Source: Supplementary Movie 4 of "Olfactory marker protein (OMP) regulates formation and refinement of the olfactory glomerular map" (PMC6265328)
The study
The authors image odour responses in the olfactory bulb of living, anaesthetised mice in which one or both copies of the OMP gene are replaced by synaptopHluorin (spH), a fluorescent reporter of synaptic activity carried by all olfactory sensory neurons. They also examine the anatomy of glomeruli, the structures where these axons end.

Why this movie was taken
It shows dF/F responses (fluorescence change relative to pre-stimulus baseline) to fresh air and different odorants, in one optical plane of one glomerulus, by two-photon microscopy through a cranial window. The text suggests an OMP-/- mouse, but the movie legend does not give the genotype. Single greyscale panel; brighter should mean a larger spH increase. The 32 frames probably each show a different stimulus rather than successive times (the two-photon panel had 32 odorants), but this is not stated. Each odour was given for 20 s. No clock, odour label or scale bar is visible in the frames seen.

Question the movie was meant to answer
How is the response to each stimulus distributed across the glomerulus, and how does it compare between stimuli?

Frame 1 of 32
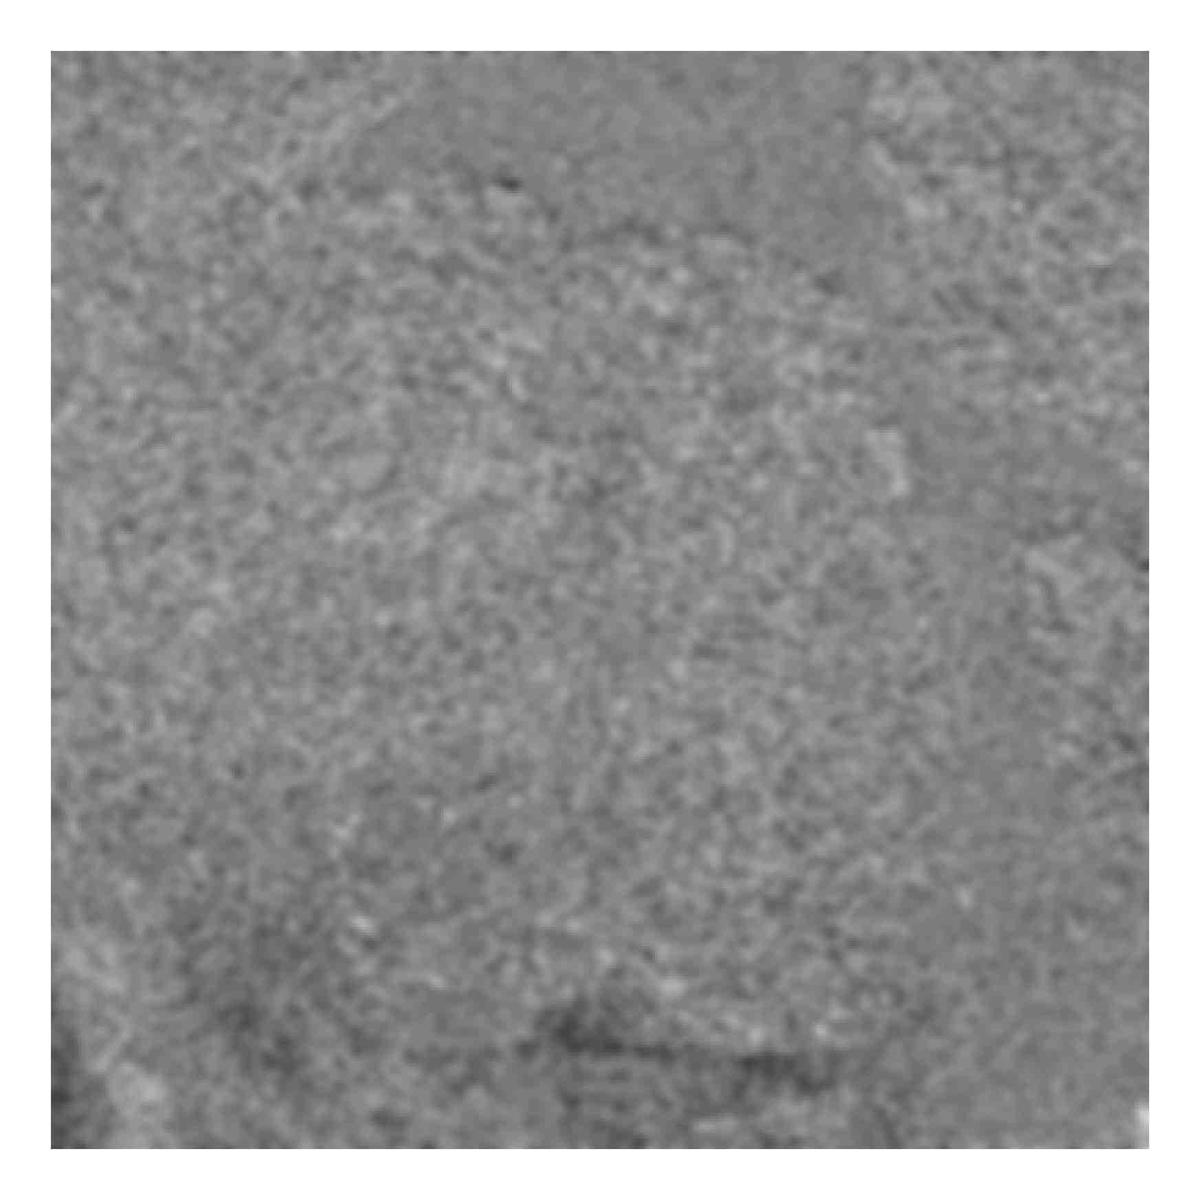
A glomerulus is the meeting point where axons of olfactory sensory neurons release glutamate onto mitral, tufted and periglomerular cells. In normal mice, nearly all the sensory axons entering one glomerulus carry the same odorant receptor, so they should share odour preferences. Here synaptopHluorin sits inside their synaptic vesicles, dim at acidic pH; when an odour drives firing and vesicles fuse, the lumen meets neutral extracellular fluid and the reporter brightens. The signal therefore tracks net transmitter release from the sensory terminals, not postsynaptic firing. Replacing OMP, a cytosolic protein that other work links to cAMP buffering (PMC7198493), with this reporter lets the experiment ask whether all parts of a glomerulus answer each stimulus alike, or whether separate patches prefer different odours.

In this frame the terminals show no clear evoked release: dF/F stays near baseline, with no coherent bright domain. A slight, diffuse lift covers much of the neuropil but continues into the neighbouring glomeruli, so it does not single out any axon group. That fits fresh air or an ineffective odour, though no label says which. The smoother area bordering the grainy neuropil is almost unlabelled at rest, so it probably holds periglomerular cell bodies or vessels. Narrow dips along the base run beside a bundle of incoming nerve axons that is very bright at rest; slight movement there would produce them, so I would not call them suppressed release.

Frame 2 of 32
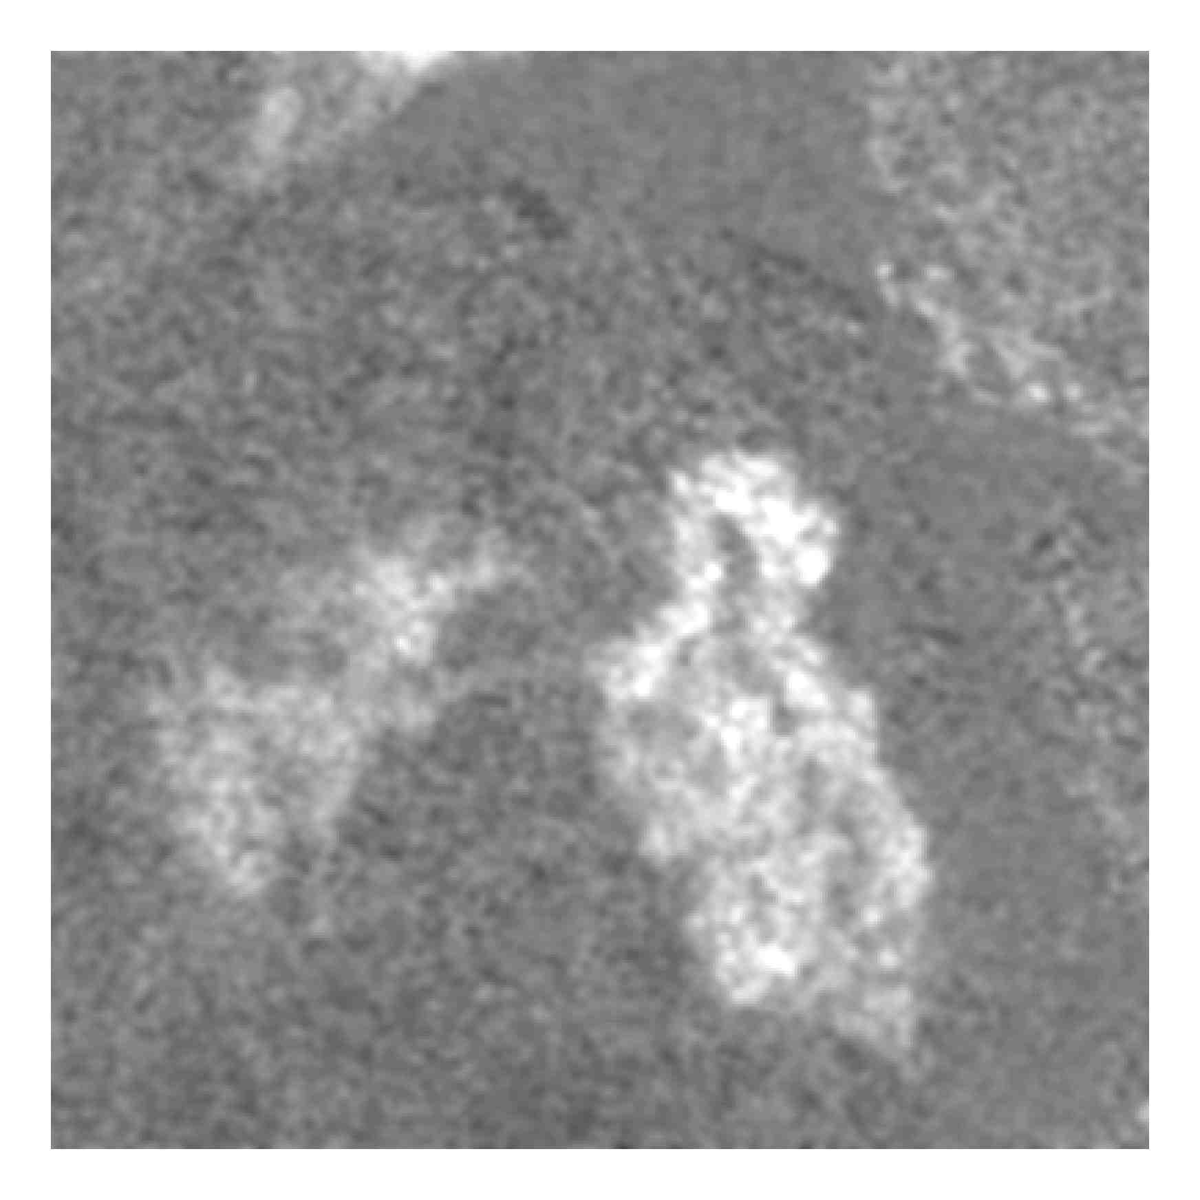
This stimulus drives transmitter release from only some of the sensory axons in the glomerulus. SpH rises strongly in an elongated domain along one flank and more weakly in a separate patch across the neuropil, while the terminals between them stay near baseline. That silent neuropil keeps the grain seen in frame 1, so it probably holds labelled axons that this odour does not recruit.

The strong domain's abrupt edge is hard to explain by odour concentration or diffuse presynaptic inhibition, which should grade smoothly. More likely, axons with different odour preferences, perhaps carrying different receptors, have sorted into neighbouring compartments. One stimulus cannot exclude a shared preference with locally different sensitivity; a complementary pattern to another odour would. Small dim gaps inside the strong domain may be unlabelled dendrites or unresponsive axons.

Beyond the smooth border zones, neighbouring neuropil also brightens in places, perhaps in adjacent glomeruli.

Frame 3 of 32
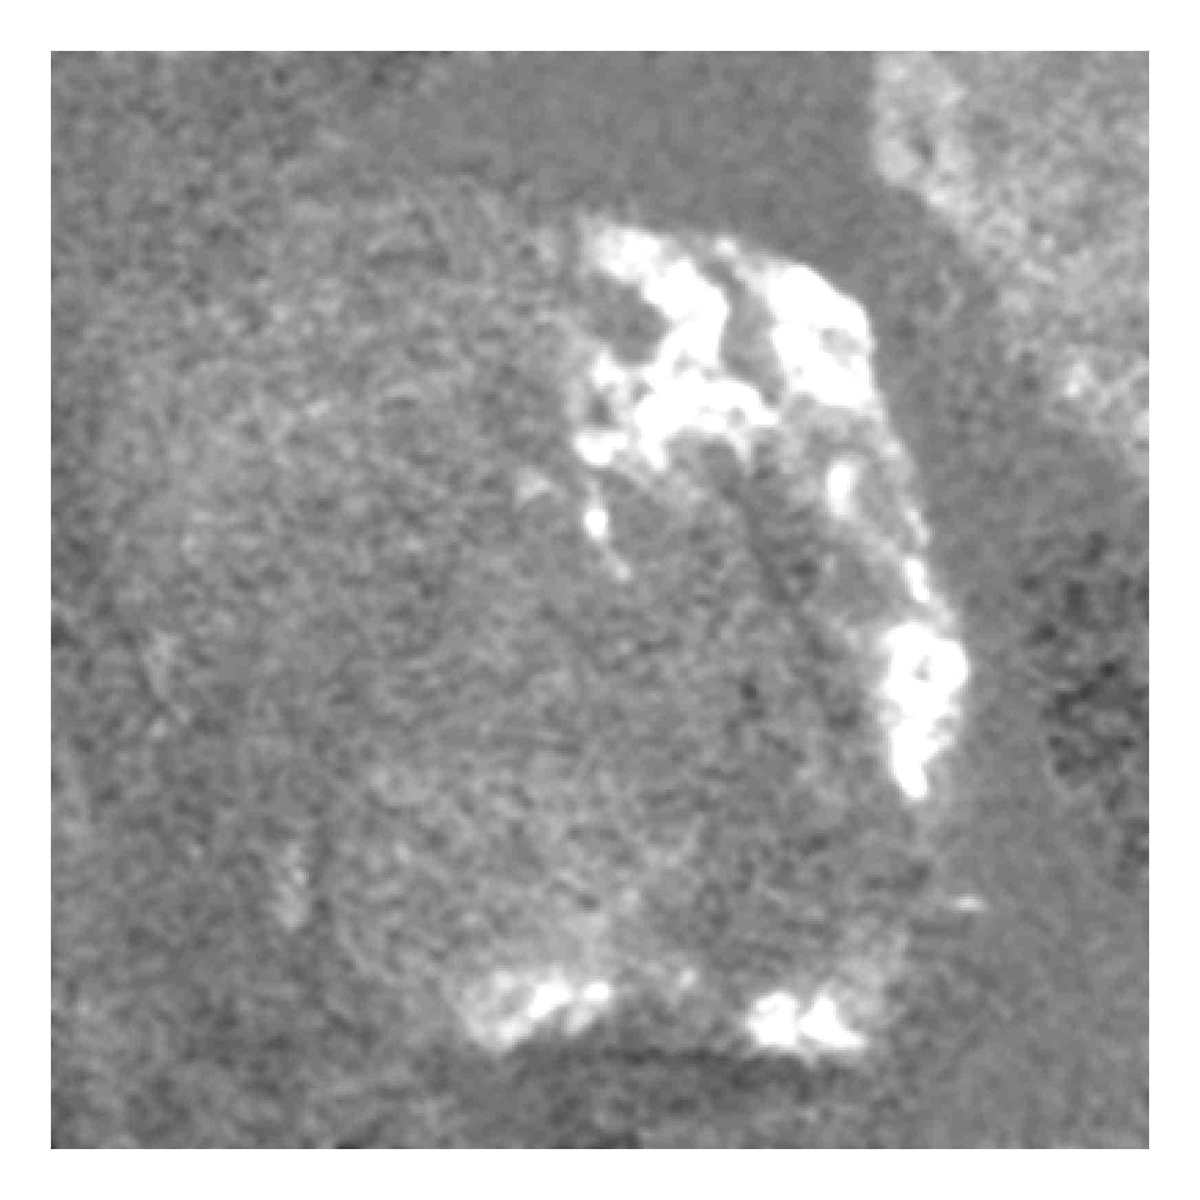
This stimulus recruits a different set of sensory axons, so the glomerulus contains terminals with distinct odour preferences. SpH now rises sharply in patches along the rim, including a large cluster at one shoulder. Most of the elongated domain from frame 2 is back near baseline, as is the weaker patch across the neuropil. This is the complementary pattern that was missing: one shared preference with locally different sensitivity would not reverse between stimuli. The surrounding borders hold their place, so a shift of focal plane is an unlikely cause.

The new shoulder cluster lies in neuropil that was silent in frame 2, confirming that functional labelled axons were there. The two domains nearly abut with little overlap, which suggests that axons sort by identity, probably by receptor, though receptors are not labelled here. Isolated bright spots and a short beaded strand beside the cluster look like single axons or small bundles with release sites, straying into neighbouring territory.

Across the border zone, an adjacent glomerulus probably also responds, more diffusely.

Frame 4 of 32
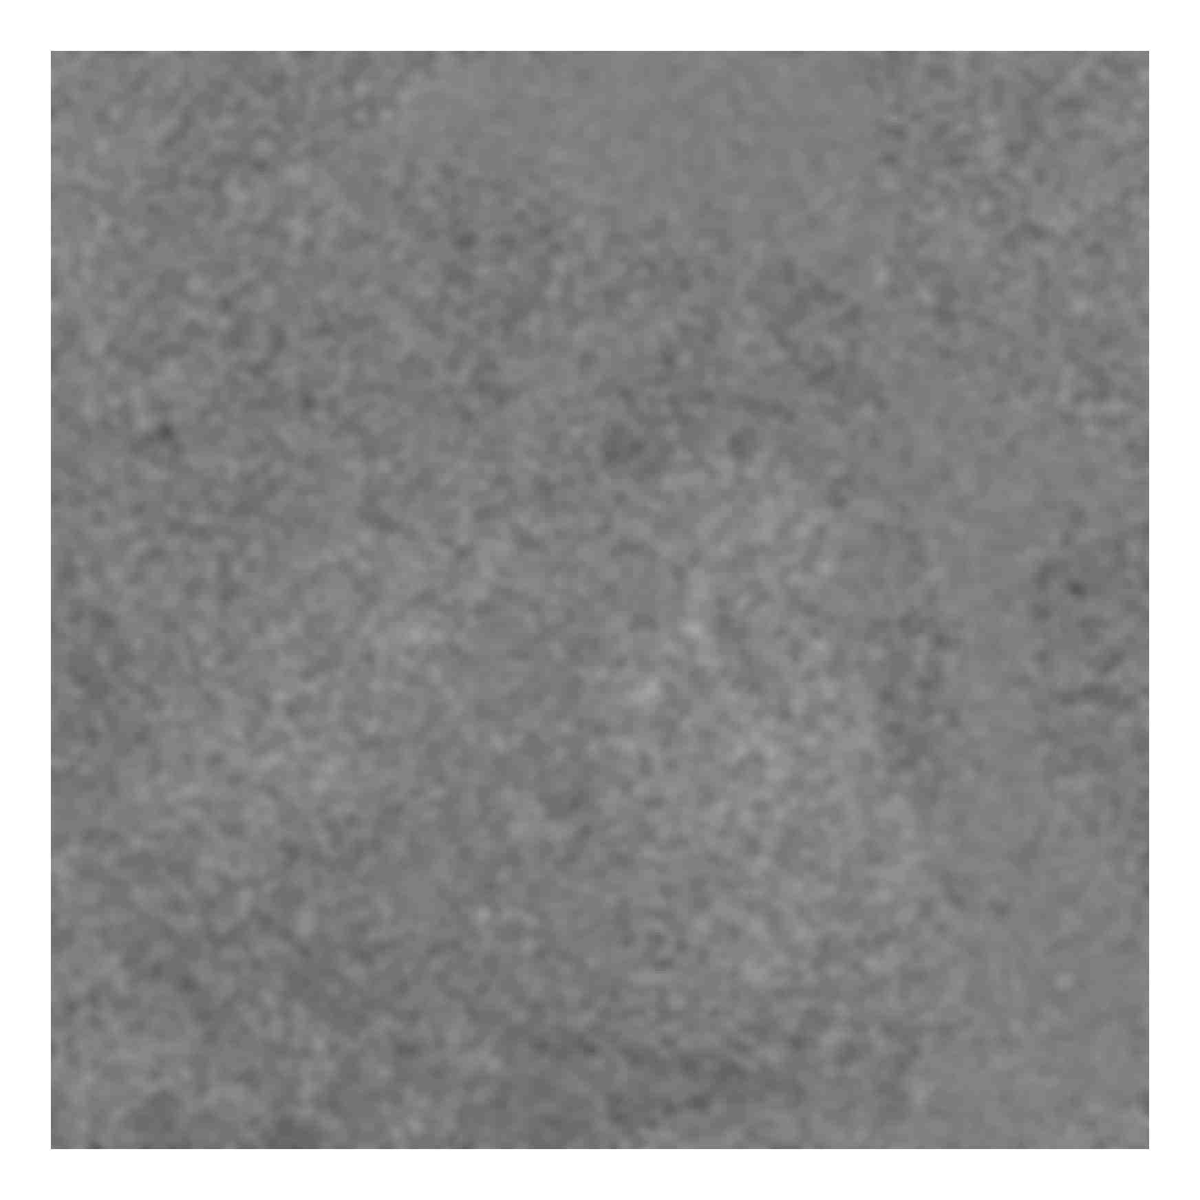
This stimulus evokes at most very weak release, and only from the flank axons and their counterpart across the neuropil. SpH is close to baseline in the rim cluster and rim patches that answered frame 3, but a very faint lift follows the outlines of the two domains of frame 2. Because the lift keeps those shapes, weak release is more likely than grain. The odour may fit these axons' receptor poorly, or the stimulus may be fresh air: other work finds that airflow alone makes some sensory axons fire, probably depending on their receptor (PMC13116878). The neighbouring glomerulus is quiet. The rim's return to baseline also argues that its bright patches reflect odour-driven release, not terminals that are constantly bright.

The rest of the glomerulus lies slightly below baseline, but so do the incoming nerve bundles beside it, which carry few release sites. The dips therefore do not trace the rim responses of frame 3, and nothing here points to vesicles still being retrieved or to a drop in spontaneous release.

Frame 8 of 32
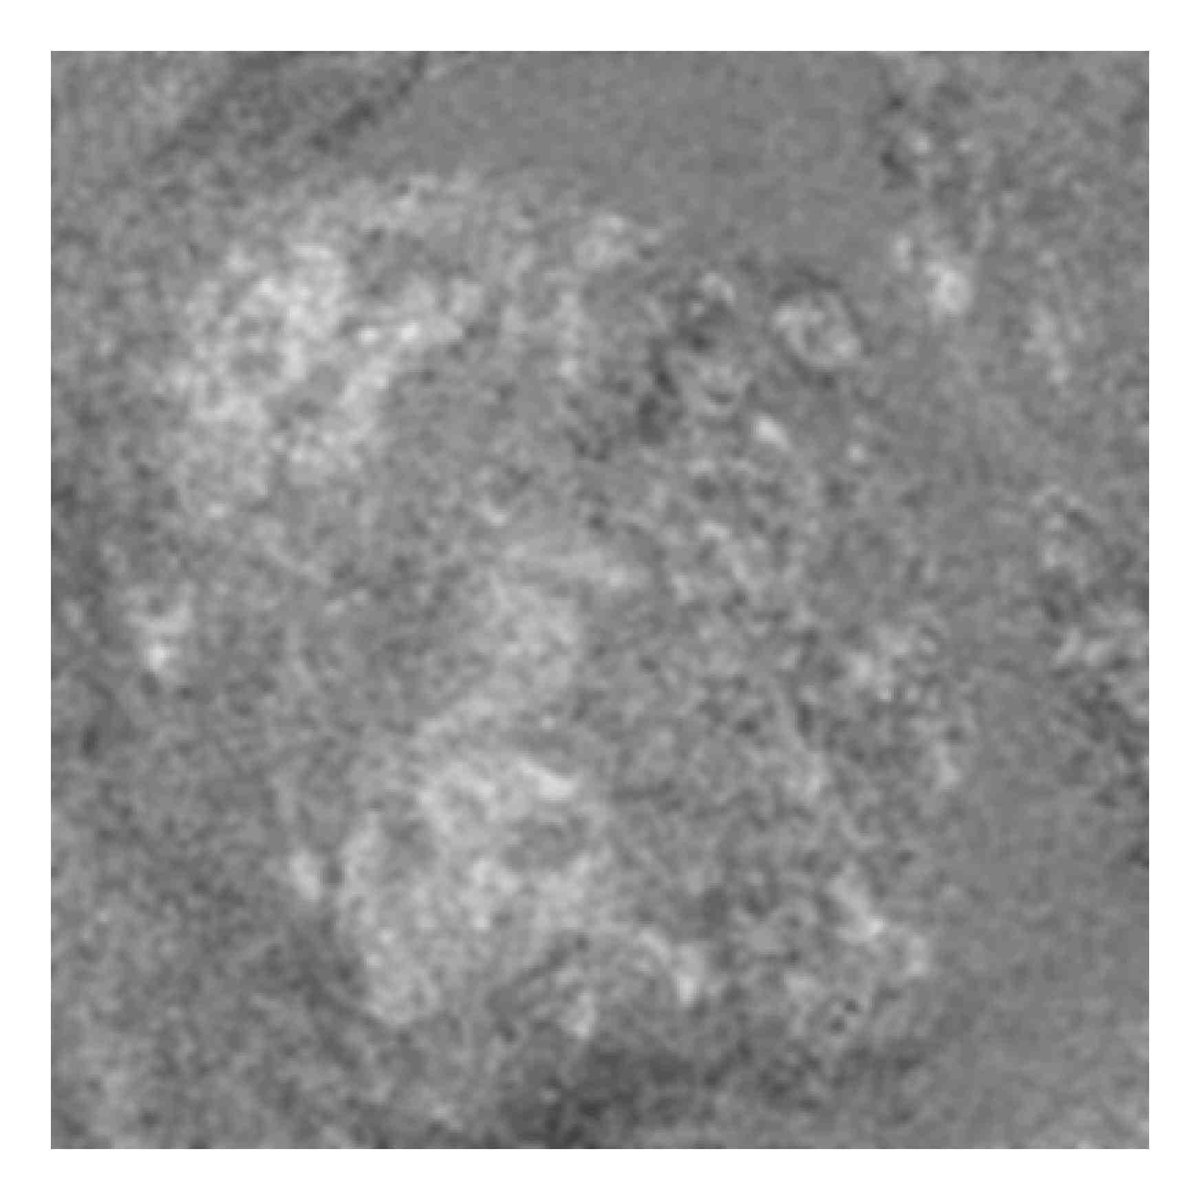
The glomerulus divides its sensory input further: the stimulus in this frame drives release from axon groups at the shoulder opposite frame 3's rim cluster and in the lower core, joined loosely through the centre. A first stimulus in this interval strongly drove the elongated flank domain and a patch across the neuropil, the compartments of frame 2, while these newly active areas stayed silent. The two maps fit together like interlocking pieces, so the gap between the earlier domains holds functional axons with another preference, probably another receptor. The plane appears slightly deeper now, so their exact edges should not be compared closely. A second stimulus gave a very weak, broad lift that partly resembles the present layout. The present response is weaker and softer-edged than the flank's, perhaps from lower affinity or sparser, mixed axons. Paired bright and dark specks on the flank suggest tissue movement, so I would not read release there.

A third stimulus left this glomerulus nearly silent but drove most of the visible neighbour beyond the border zone. The small patch on that neighbour's edge that had answered alongside the flank domain now stayed near baseline, so the neighbour is probably compartmented too.

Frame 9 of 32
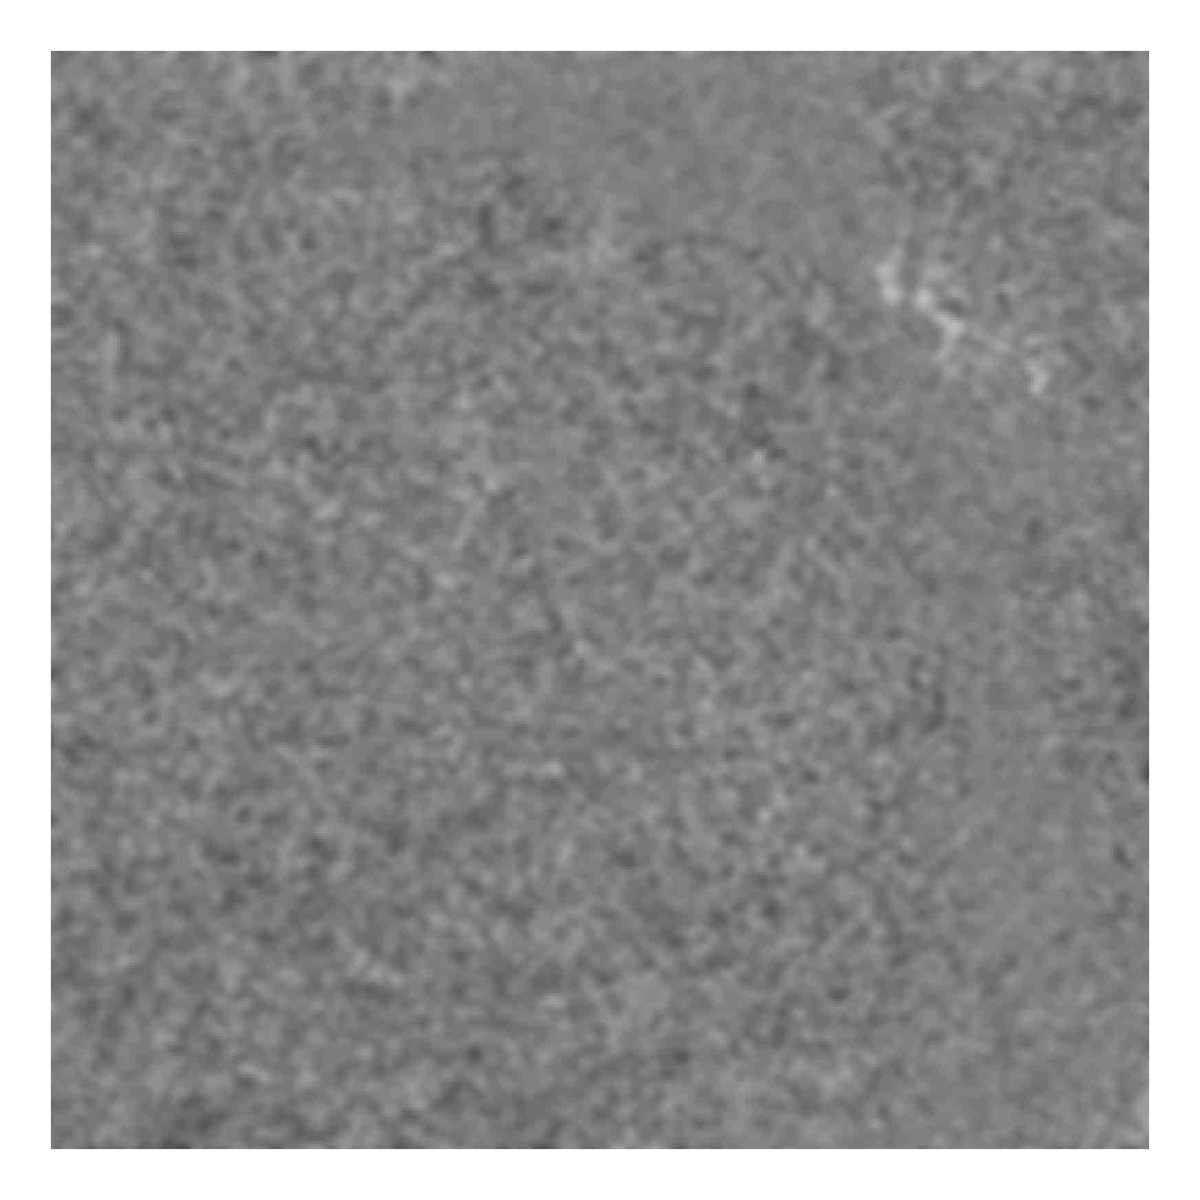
This stimulus leaves the sensory axons of the main glomerulus essentially unrecruited. SpH is flat across the shoulder, centre and lower core that released in frame 8, and the flank domain is quiet too. All compartments fall silent together, as expected for fresh air or an odour that suits none of their receptors. I see no dips matching earlier response domains, so nothing here suggests incomplete vesicle recovery or reduced spontaneous release.

The one clear signal is a thin, broken strand along the neighbouring glomerulus's edge, beyond the border zone, while the rest of that neighbour stays at baseline. It lies within the small patch that earlier answered alongside the flank domain, and that stayed quiet when most of this neighbour responded. The same edge bundle releasing again without its surroundings supports a separate preference, and so compartments in the neighbour as well. A slight shift is a poor explanation, because the strand matches a known response and no equally strong dark edge accompanies it.

